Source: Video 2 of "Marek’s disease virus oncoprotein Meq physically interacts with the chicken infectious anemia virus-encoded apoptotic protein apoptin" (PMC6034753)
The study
The authors ask whether Meq, the oncoprotein of Marek's disease virus, and apoptin, an apoptosis-inducing protein of chicken anemia virus, affect each other in chicken cells. DF-1 cells, an immortalised chicken embryo fibroblast line, were transfected with Meq, apoptin or both, seeded at 5,000 per well in 96-well plates, and left overnight before a caspase 3/7 reagent was added.

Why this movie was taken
It is one of six conditions filmed in parallel, probably cells transfected with Meq alone. Single panel: phase contrast in grey, with green overlaid; green objects were counted as apoptotic cells (caspase 3/7 reagent). IncuCyte ZOOM, 10× objective, one image every 2 h, clock from day 0, 0:00 to day 3, 20:00 (92 h). Scale bar 300 µm; field 1.70 × 1.27 mm.

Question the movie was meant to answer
Does caspase 3/7 signal appear in these cells, when and in how many, and what happens to cell coverage over the same time?

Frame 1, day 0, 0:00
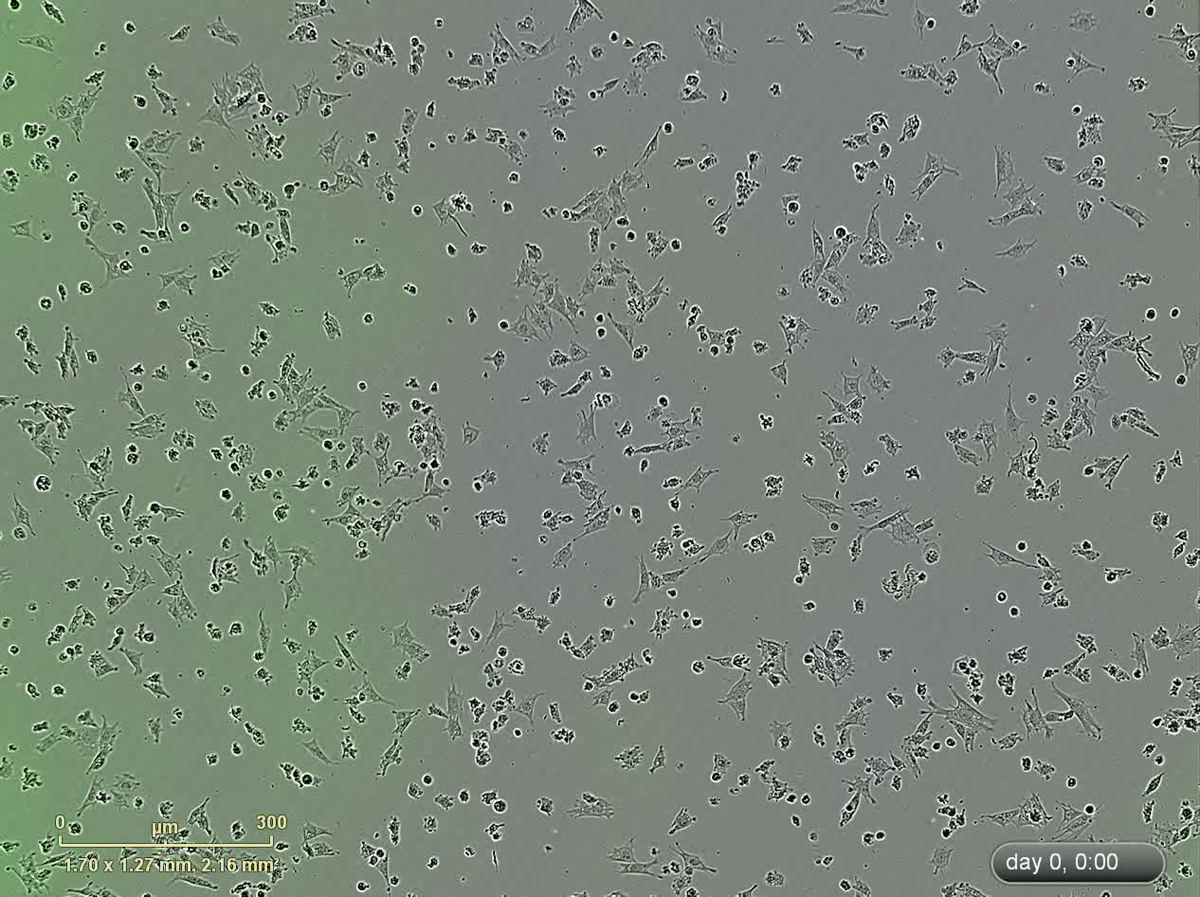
DF-1 cells are immortalised chicken fibroblasts that crawl, spread and divide on plastic until they form a sheet. These were probably transfected with Meq, the bZIP transcription factor through which Marek's disease virus transforms cells; in chicken embryo fibroblasts Meq binds p53 and blunts p53-driven apoptosis (PMC2999606). Apoptin pushes the opposite way, so a Meq-only well would show how these cells fare without it. Reagents of this type usually carry a DEVD peptide on a DNA dye: executioner caspase-3 or -7 cuts the peptide, and the freed dye lights up the nucleus. A signal therefore reports executioner caspase activity, while phase contrast shows attachment, spreading and coverage.

At the start the population is sparse and stressed or still settling. Some cells have spread into flat polygons and spindles with thin processes, often in small groups, so they have working adhesions and a cytoskeleton under tension. Many others are compact, round or knobbly, singly or in clusters, with much bare plastic between them. The supplement counts hours after transfection from this clock, so these cells are probably only hours into attachment: some are still settling, others damaged by transfection and replating, in mitosis or already dead. One frame cannot separate these. No cell shows a distinct caspase-positive nucleus, but if the overnight wait and the reagent that follows it still lie ahead, that says nothing about caspases. The haze along one side spans cells and empty plastic alike, so it is background.

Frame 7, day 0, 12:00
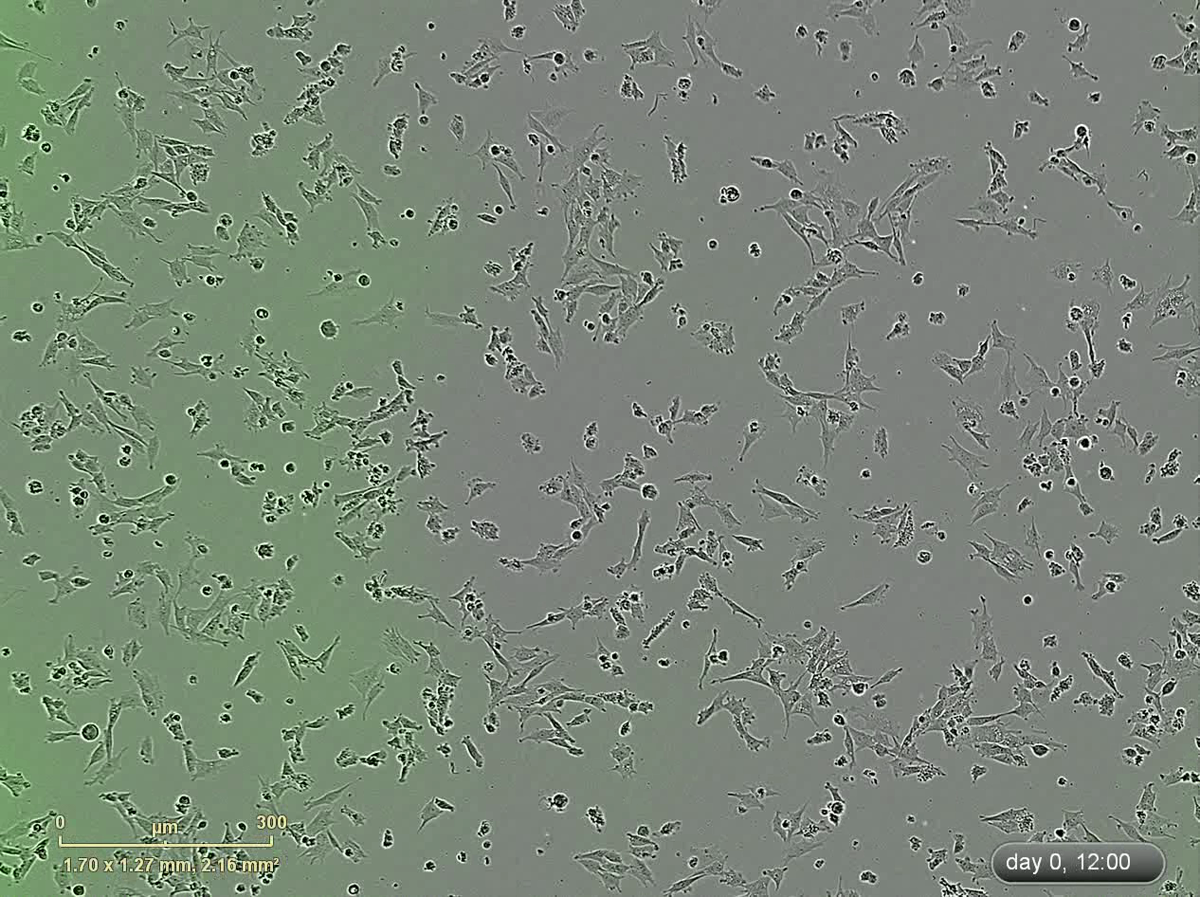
Over these 12 hours the attached fibroblasts recover and become more active, spreading, crawling and linking up. More of them are now elongated spindles or broad polygons, and many lie in chains and loose groups where small, separate clumps stood before. The groups change shape and place so much from one 2 h image to the next that the cells must be motile, probably driven by actin protrusion at the front and myosin pulling at the rear. Coverage rises only modestly, with bare plastic falling from roughly 65% to 59% of the field, and spreading could explain much of that. Some large, smooth, round cells may be in mitosis, but no division can be followed at this interval, so growth is not yet shown.

Many compact round cells and clusters remain, and no distinct caspase-positive nucleus appears. That cannot be read as absence of executioner caspase activity, because the reagent may not yet be in the well. These cells may be weakly attached, dividing, dying or already dead. Whether Meq aids the recovery cannot be judged from this well alone.

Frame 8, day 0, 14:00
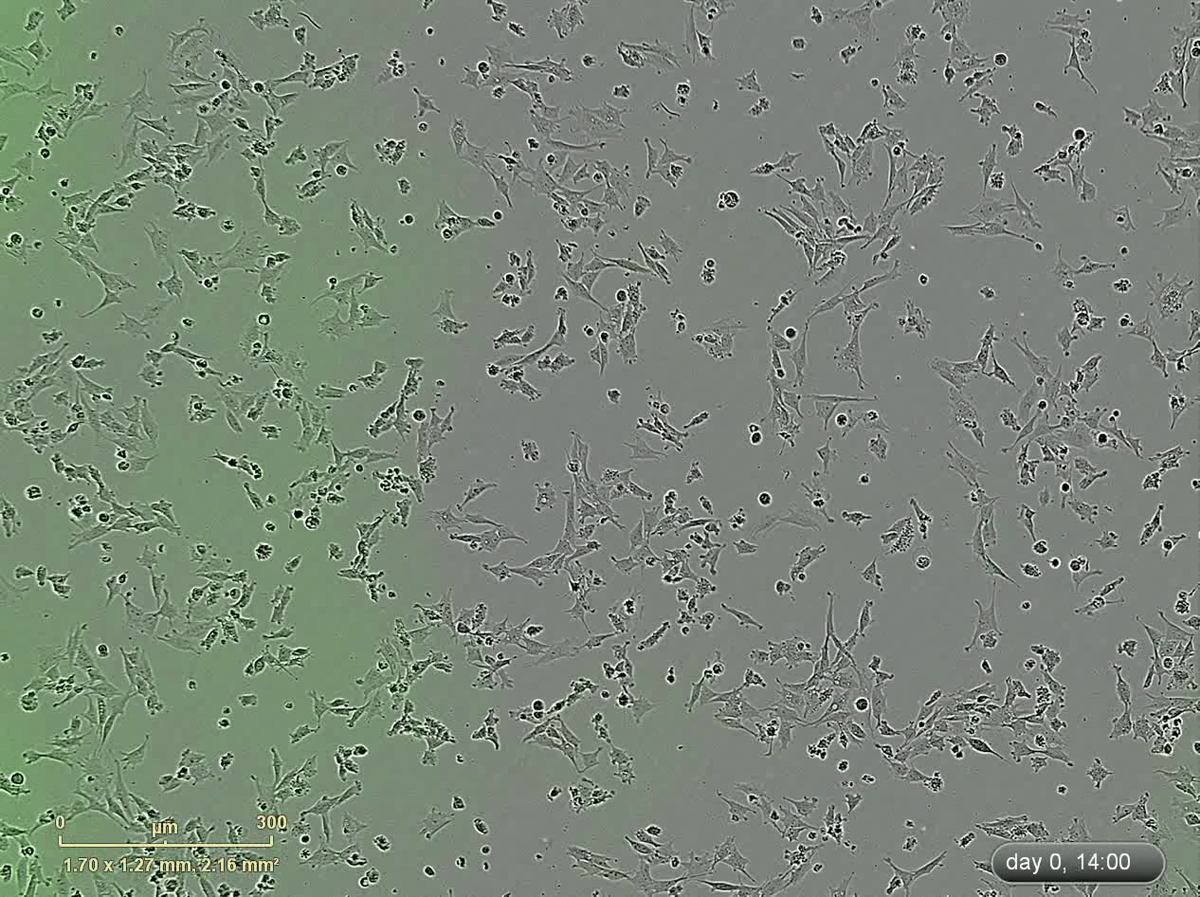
The spread fibroblasts keep crawling and regrouping, while many isolated round cells do nothing, so the population seems to hold two states. In 2 h the spindles and polygons have changed outline, partners and position, and several chains have broken up and re-formed nearby. That takes rapid turnover of adhesions and actin. Many compact round cells between them sit almost exactly where they were, with the same shape. This makes mitosis less likely for those cells, since rounding for division usually lasts about an hour or less in cultured cells. They are probably arrested, damaged or already dead, but still stuck to the plastic.

One large, smooth round cell is gone from its place, where elongated cells now lie. It may have divided or respread, but the 2 h gap hides which.

Coverage rises slightly, faster than in earlier 2 h steps. No distinct caspase-positive nucleus appears, which is uninformative if the reagent has not yet been added.

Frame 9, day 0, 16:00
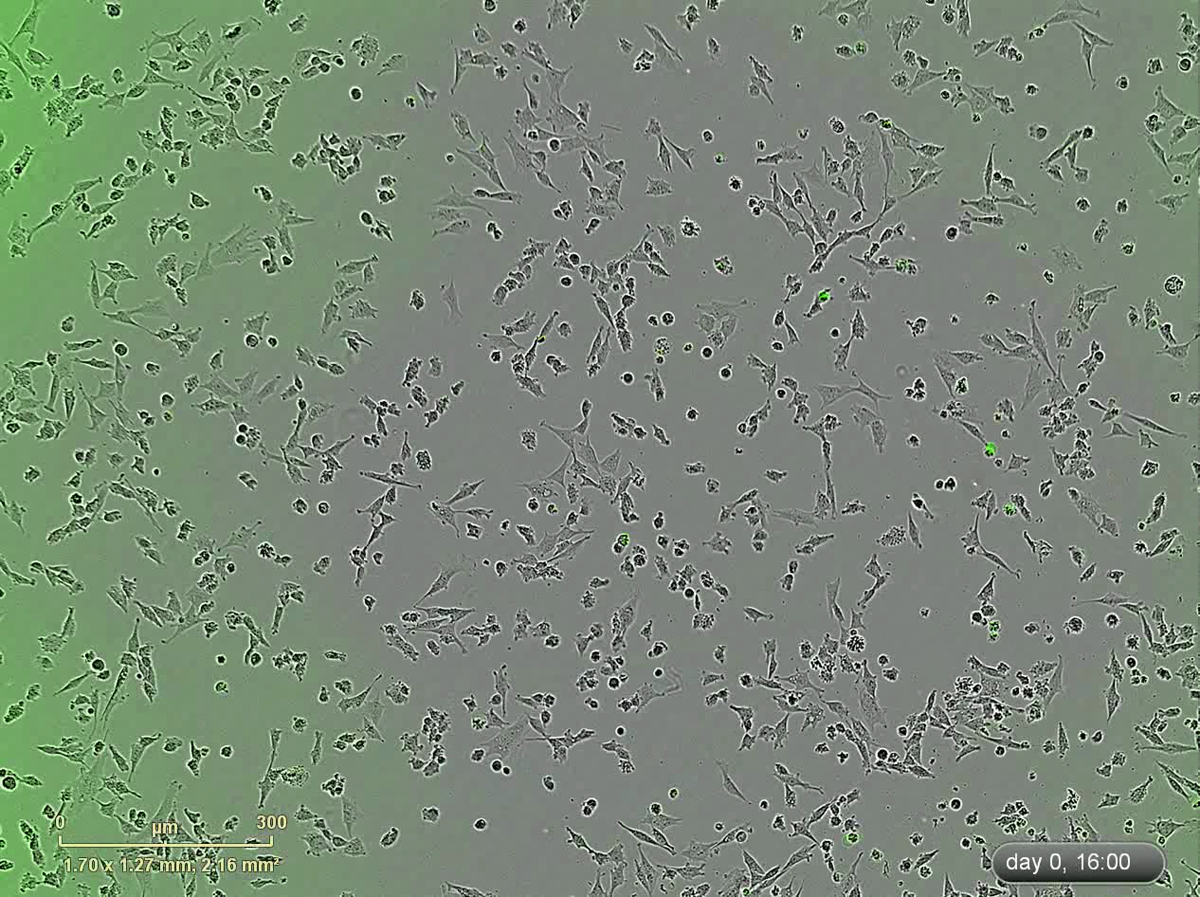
A small number of cells now show executioner caspase activity, and many more have lost their spread shape. About a dozen caspase 3/7-positive spots have appeared, two or three of them strong, mostly on compact or knobbly cells. These cells are probably apoptotic, yet most round cells remain negative. Meanwhile many polygons and spindles have shortened or rounded, chains have broken into separate cells, and coverage has dipped. Many round cells are also no longer where they were.

Retraction so widespread within 2 h, far beyond the few positive cells, suggests a shared disturbance rather than many separate deaths. The reagent very probably went in during this gap: the fluorescent background brightens in the same image in all five wells that later show positives, but not in the negative-control well, which nevertheless retracts too. Handling, with cooling or fluid flow loosening adhesions and shifting weakly held cells, therefore explains the retraction better than the reagent's chemistry or Meq does.

The abrupt signal then marks the moment caspases became detectable, not the moment they switched on; some of these cells may have been dying for hours.

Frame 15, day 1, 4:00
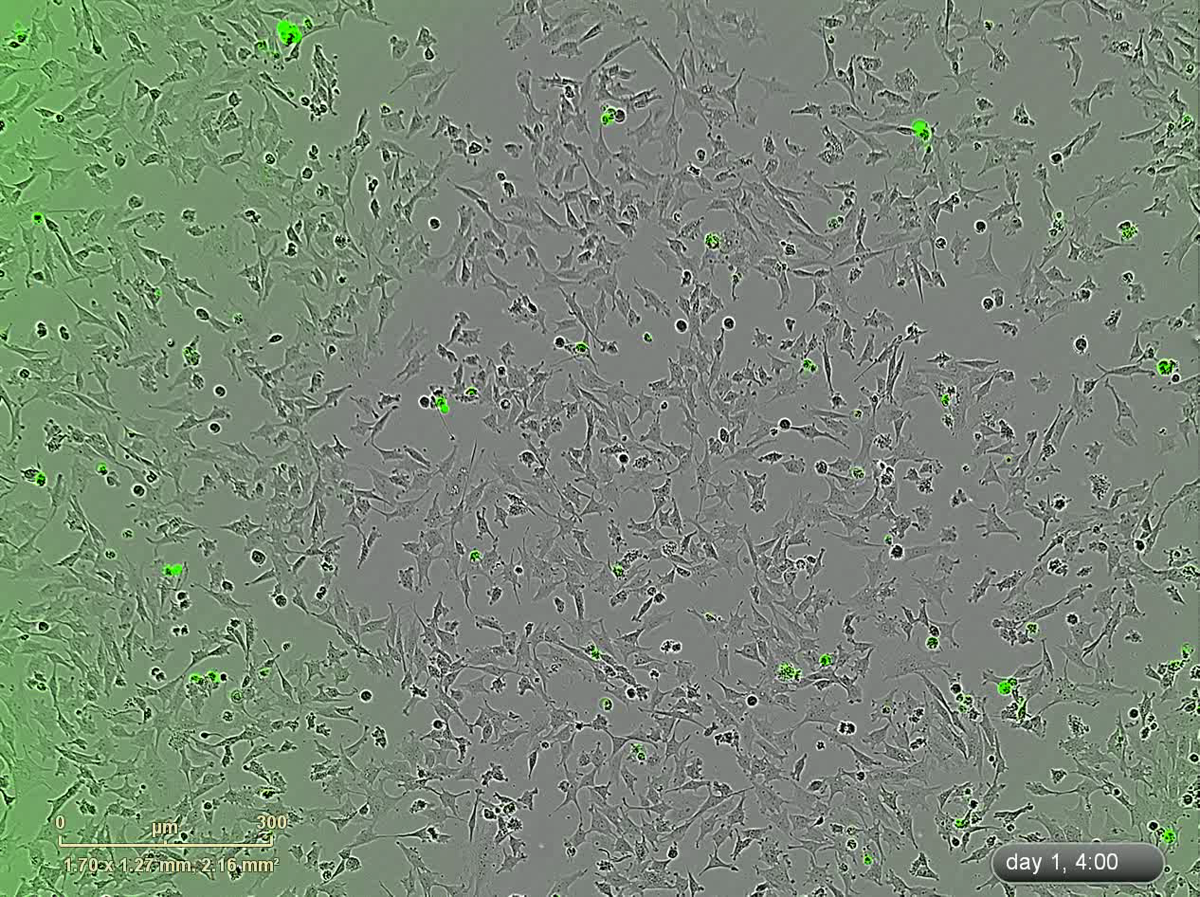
The fibroblasts recover quickly from the disturbance and build up coverage, while a small fraction dies with executioner caspases active. Many cells have flattened again within 2 h, so the earlier retraction was largely reversible, which fits brief handling better than mass death. Coverage then climbs steadily, and polygons and spindles now fill much of the formerly bare plastic. So many more spread cells are present that respreading alone is unlikely to explain it. Proliferation probably contributes, although no division can be followed at 2 h spacing.

Caspase 3/7-positive cells have risen from about a dozen to roughly 30, but the population has grown too, so the dying fraction has risen less. Most are compact, knobbly or lobed, consistent with apoptotic blebbing, and lie scattered among healthy neighbours. One seems to brighten over about 4 h and then lose its signal, while others vanish, probably by detaching or breaking up. Each frame therefore shows current positives, not cumulative deaths. Most smooth round cells remain negative.

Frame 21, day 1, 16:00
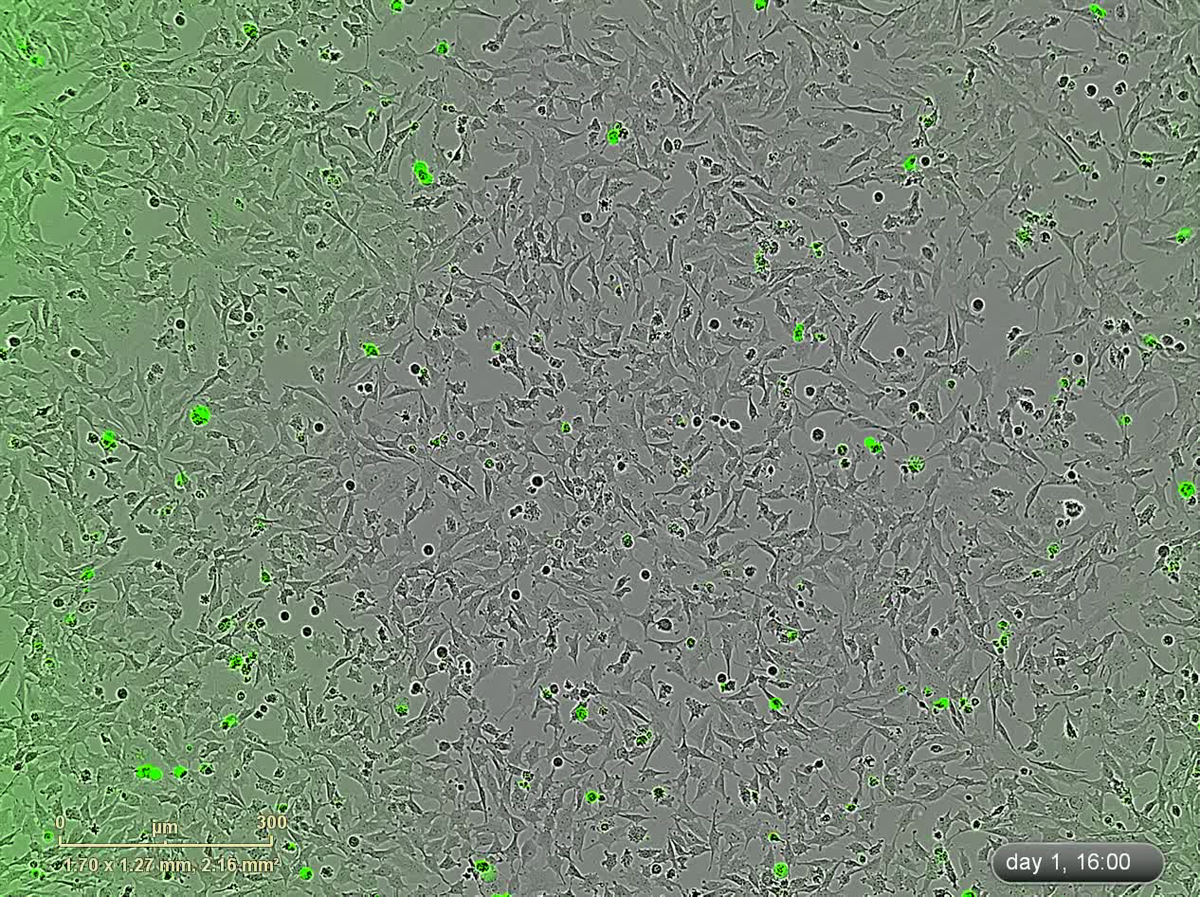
The fibroblast population keeps expanding even as more of its cells die by a caspase route. Spread cells close most of the remaining gaps over these 12 hours, leaving short spindles and polygons packed side by side. Cell number rises across the whole field, which is hard to explain by spreading or by migration from outside, so this strengthens the case for proliferation. Smooth round cells are still common and mostly negative. Some may be in mitosis, but no division can be followed.

Caspase 3/7-positive cells rise from about 30 to roughly 50 to 60, mainly in the second half of the interval. That probably outpaces growth slightly, yet it remains a few percent of cells. Positives stay scattered, often blebbed or fragmented, with no spreading front of death. Most last one or two images, but one bright cell or cluster persists for about 10 h, so signal lifetime varies and counts do not measure death rate directly. Crowding, nutrient depletion or delayed transfection damage could each contribute.

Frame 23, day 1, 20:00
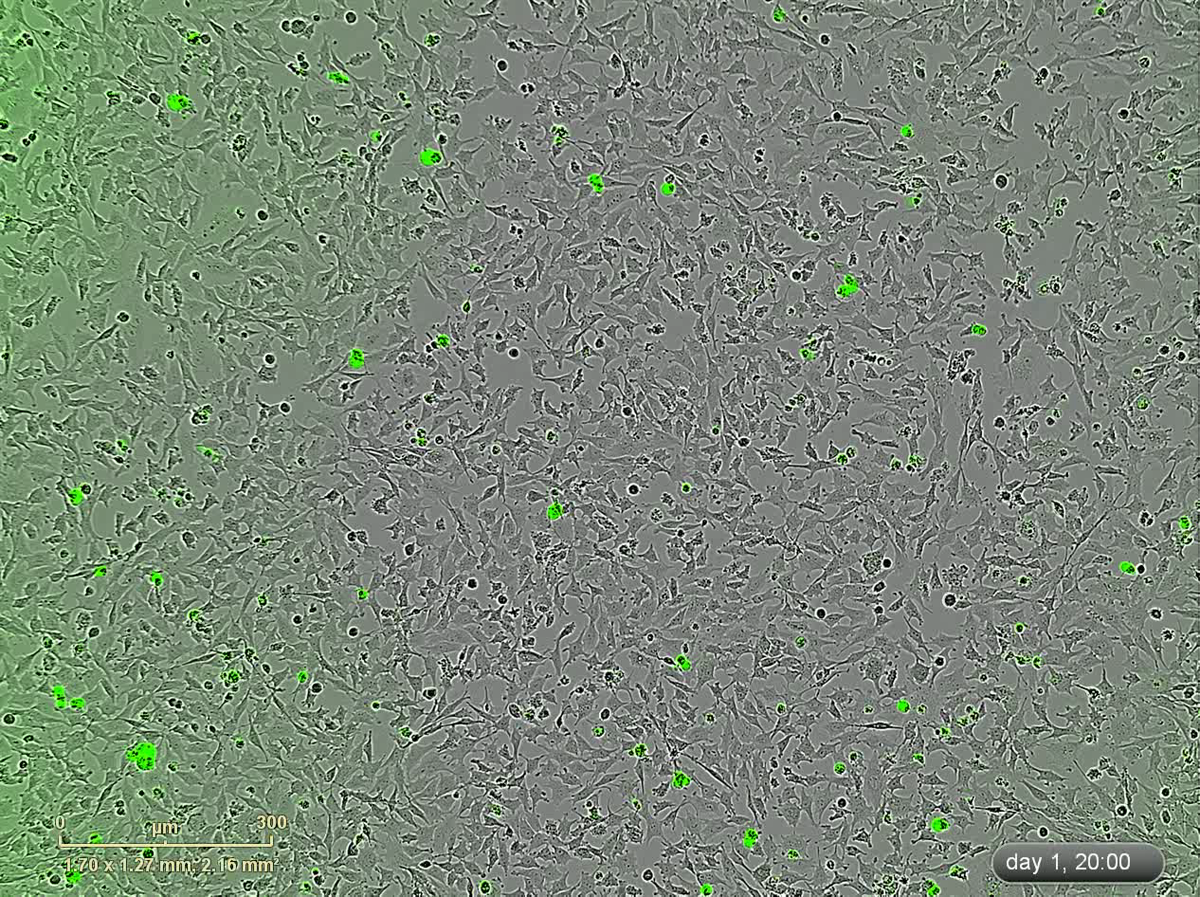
New caspase signals and fading ones now look roughly balanced, while the living fibroblasts go on narrowing the remaining gaps. About 50 to 60 cells are caspase 3/7-positive, much as before. Roughly half of them can be found again close by 2 h later, so the flat count hides steady replacement alongside signals that persist; several bright bodies in the upper left stay positive through all 4 h.

Individual cells show the loss. One bright round cell or cluster dims over 2 h and is almost dark by 4 h, yet its knobbly body stays put. Its membrane has probably failed late in apoptosis (secondary necrosis), letting dye or DNA leak out, though bleaching is possible. Loss of signal therefore does not require detachment, and some dark, knobbly bodies may be old apoptotic corpses. Conversely, a dark, knobbly body near the lower margin appears strongly positive 2 h later, so shape change can precede detectable signal.

Three smooth, round cells in one gap disappear within 2 h and spread cells occupy the space; division, respreading or detachment could explain this.

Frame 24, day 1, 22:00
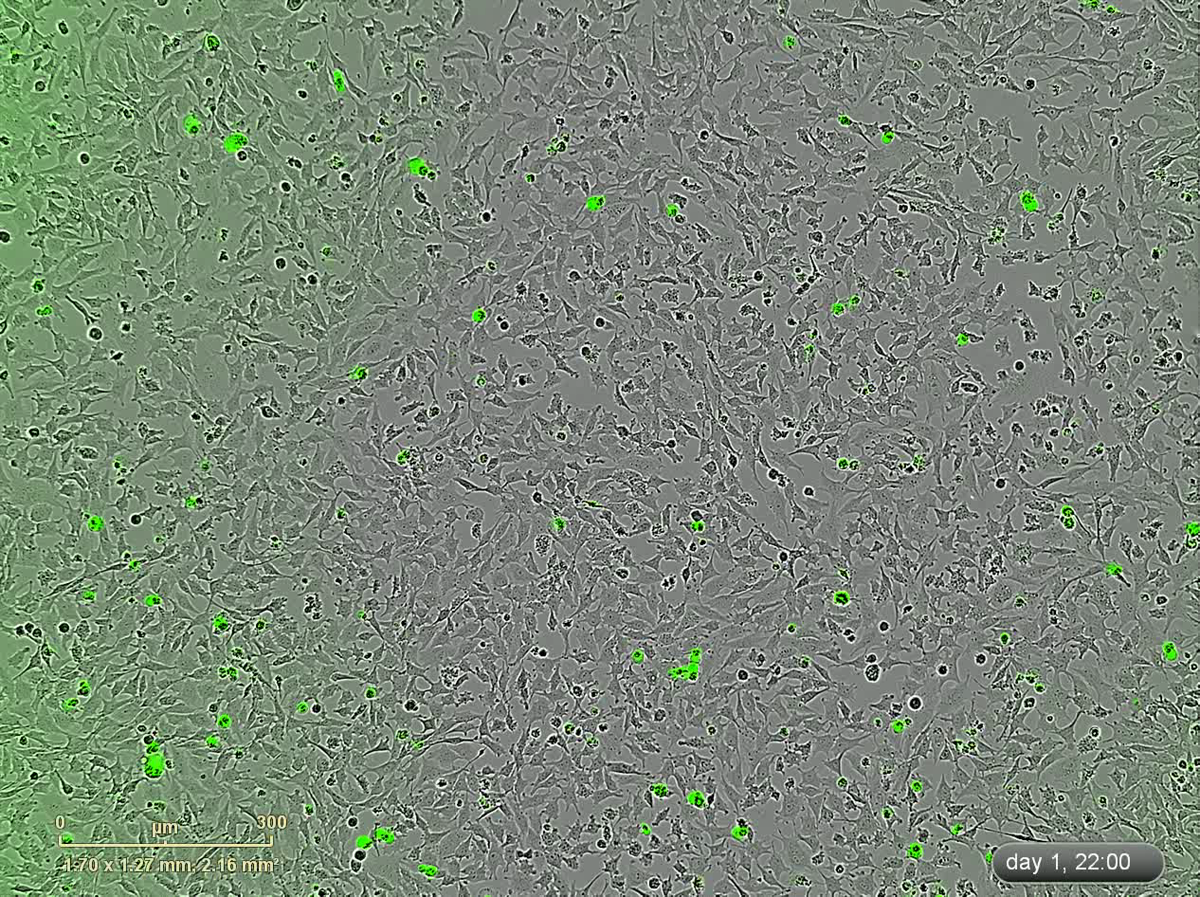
The caspase-positive population grows slightly as signal outlasts one 2 h interval in most dying cells. About 65 bodies are clearly positive, and roughly two thirds of those in the previous image, more of the bright ones, have a positive body within 30 µm of their old place. Apoptotic cells here evidently keep their dye-bound DNA for hours, so persistent bodies add to the count along with new deaths.

These bodies seem to be at different stages. Two in the left and central sheet, round and strong before, are now smaller or dimmer and more broken up, consistent with fragmentation or leakage of the dye-bound DNA. Elsewhere signal appears where no strong positive lay nearby, for example on compact cells along the right margin and near the lower edge; drift of loosely held bodies could explain some of these.

The living fibroblasts rearrange their outlines and still gain a little coverage, leaving roughly 4% of the field as bare plastic, mainly on the right. Growth has not visibly stopped.

